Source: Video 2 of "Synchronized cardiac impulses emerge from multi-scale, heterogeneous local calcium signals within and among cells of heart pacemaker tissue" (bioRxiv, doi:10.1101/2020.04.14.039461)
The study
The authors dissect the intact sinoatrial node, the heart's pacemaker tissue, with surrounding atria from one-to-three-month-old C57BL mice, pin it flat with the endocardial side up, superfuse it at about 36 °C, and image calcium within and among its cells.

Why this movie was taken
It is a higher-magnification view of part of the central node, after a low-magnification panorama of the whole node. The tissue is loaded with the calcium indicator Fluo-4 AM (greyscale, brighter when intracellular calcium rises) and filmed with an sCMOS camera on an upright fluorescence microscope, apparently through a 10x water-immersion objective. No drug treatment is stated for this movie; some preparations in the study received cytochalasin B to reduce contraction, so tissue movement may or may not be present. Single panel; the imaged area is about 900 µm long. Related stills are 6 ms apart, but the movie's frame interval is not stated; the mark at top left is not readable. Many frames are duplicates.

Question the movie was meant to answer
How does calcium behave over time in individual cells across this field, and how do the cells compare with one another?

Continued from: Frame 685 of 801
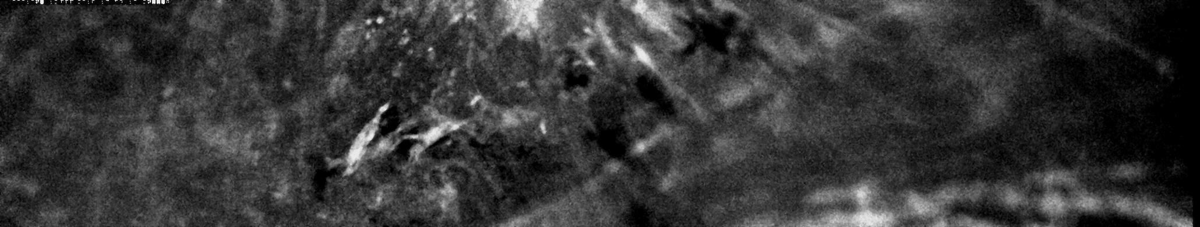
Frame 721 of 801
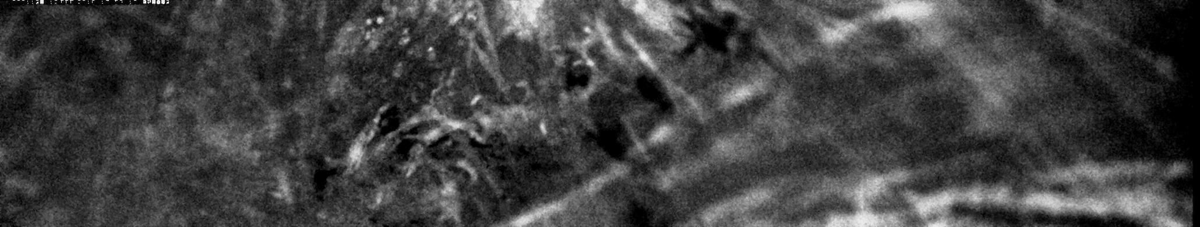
The node fires its fourteenth shared transient, about 52 frames after the last. Calcium in the close-up patch stays diastolic through 697, jumps by 703, peaks near 709 and is well down by 721. The rod-shaped cell rises with it, is clearest at 709 and has faded by 721. The oblique strand joins slightly late and outlasts the patch, and the alternating strands are again in their large, even-beat phase.

The compact pair at the meshwork's far-side end is still bright at 691 and declines through the shared upstroke, remaining about a third above its resting level relative to its peak at 721. Its curved neighbours rise with the beat at 703 to 709. The pair is therefore decaying slowly from one long event rather than alternating with its neighbours, and this beat does not restart it.

The slender pair beside the bright clump becomes distinct at about 719, as the patch relaxes, 92 frames after its last firing. Its lag behind the shared onset, 18 frames, is the same as at frame 243: five of its cycles have spanned nine shared ones. That is what a rhythm of about 95 frames sliding past one of 53 would give, and it argues against capture at every second beat.

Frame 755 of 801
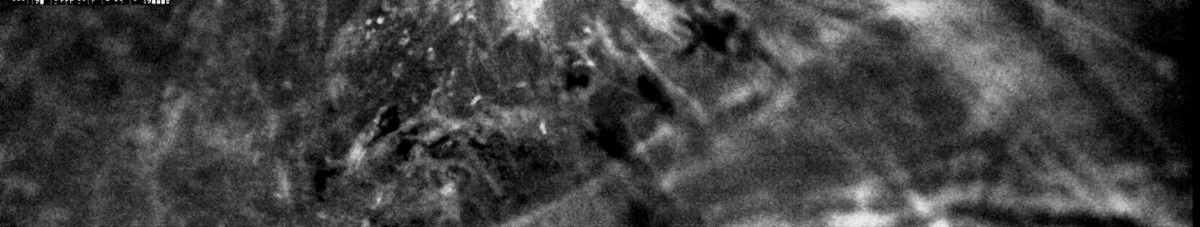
The node relaxes from its fourteenth shared transient and starts a fifteenth, about 54 frames after the last onset. Calcium in the close-up patch declines, ever more slowly, to a low near 749 and jumps by 755, with no resolvable local release beforehand. The rod-shaped cell and fine fibres crossing the marginal bundle rise with it. The oblique strand fades by about 744 and is still dim at 755, again joining slightly late.

The slender pair beside the bright clump stays clear from 721 through 738 and is nearly gone by 749, so its transient falls within shared relaxation and ends before the new beat. Meanwhile the dim cell beside the meshwork's far-side end fires near 725, about 140 frames after its previous firing. The Y-shaped cell rises with the new shared beat at 753 to 755, again two beats after its last. Three groups thus show three behaviours at once: two keep separate, longer rhythms, and one follows every second shared beat.

The compact pair at the meshwork's far-side end has not returned to its resting level. The fibre and segment beside the dark gap decay more slowly than the patch and are close to their minimum by 749.

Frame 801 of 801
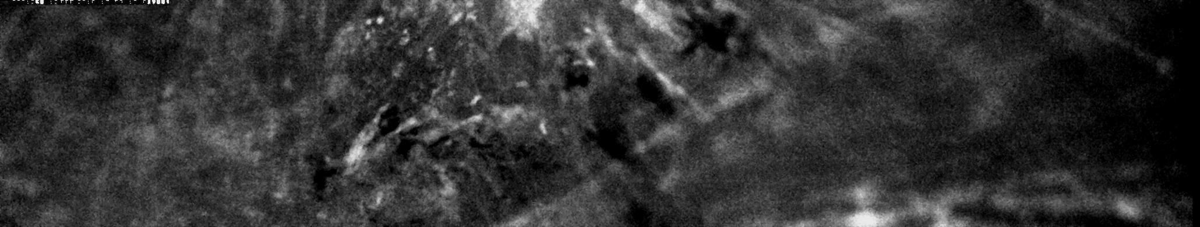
The node fires its fifteenth shared transient and relaxes nearly to diastolic level. Calcium in the close-up patch peaks near 763, falls most steeply by 778 and is lowest at 801. The rod-shaped cell and far-side crossing strands share this beat but fade by about 786, and the Y-shaped cell fires with it. The oblique strand fills in at 763 to 770, and its segments near the dark gaps again outlast the patch.

Compact meshwork cells brighten around 770 to 780 and stay raised past 786. The compact pair at the meshwork's far-side end, never fully recovered from its long event, brightens slightly again near 790, late in shared relaxation. Slow clearance or delayed release probably explains both. The fan is silent, and the slender pair is silent too, as expected midway through its cycle.

Across the movie, most visible cells keep one beat of 52 to 54 frames. Within it, neighbouring strands alternate large and small transients on opposite beats, while minorities fire at longer intervals, rarely or for longer. That suggests a shared rhythm coexisting with heterogeneous, imperfectly coupled cells; membrane potential would be needed to separate failed capture from differences in calcium handling.

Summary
The sinoatrial node sets heart rhythm through small myocytes that fire spontaneously. In other work, late-diastolic sarcoplasmic-reticulum calcium release drives exchanger current toward threshold; L-type entry then triggers a whole-cell transient, cleared by SERCA and sodium-calcium exchange. Here the main population produced fifteen transients 52 to 54 frames apart. The close-up patch rose in about six frames and stayed above half-height for about 20. The rod-shaped cell kept exact step; far-side crossing strands, the oblique strand and meshwork followed within a few frames, and the meshwork stayed high longer. Other cells did not follow every beat. A slender pair beside the bright clump fired eight times, every 88 to 102 frames. A Y-shaped cell came to fire near every second beat. A fan fired only near 187 and 611, and two parallel strands only near 333. Cycle length in milliseconds is unknown because the frame interval is unstated.

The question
Partly answered. Calcium is rhythmic and shared in most active cells, but cells differ in rate, phase, duration and beat-to-beat size. The kymograph and frames 65, 225 and 649 show the shared beat. Frames 243, 539 and 721 show the slender pair after, before and again after the upstroke; 195 and 615 show the fan; 339 shows the parallel strands; 667 to 691 show a compact meshwork pair in its one long event. Tissue landmarks move by less than half a micrometre, so contraction explains little of this. Local diastolic release could not be resolved. Absolute amplitudes cannot be compared between cells because loading and focus differ, and cell identity is uncertain in defocused bundles.

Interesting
First, strands in the marginal bundle and oblique strand alternate strictly: some roughly double or triple their transient on even beats, adjoining ones on odd beats, through all fifteen. Either cells fire on every second beat over a background of shared light, or release alternates in size, as in paced atrial myocytes (PMC9855423). Confidence is high for the alternation, low for its cause. Simultaneous voltage imaging, and slower pacing, would separate these.

Second, the slender pair keeps a cycle of about 94 frames while sliding past the 53-frame beat, and a spindle cell about 75 µm away fires with it, alternately strong and weak. A dim cell nearby repeats every 138 to 148 frames. They look like weakly coupled oscillators; low coupling is plausible because HCN4-positive meshwork cells lack connexin 43 (PMC10150214). Confidence is fairly high for separate rhythms. Partial gap-junction block, or pacing the bundles, would test it.

Third, some signals are slow: a segment beside a dark gap brightens for about 70 frames every 240 or so, and the compact pair stays raised after one event near 659. They may be interstitial cells or pacemaker cells with slow calcium removal. Confidence is low. Staining for HCN4 and S100B, registered to the recording, would test it.

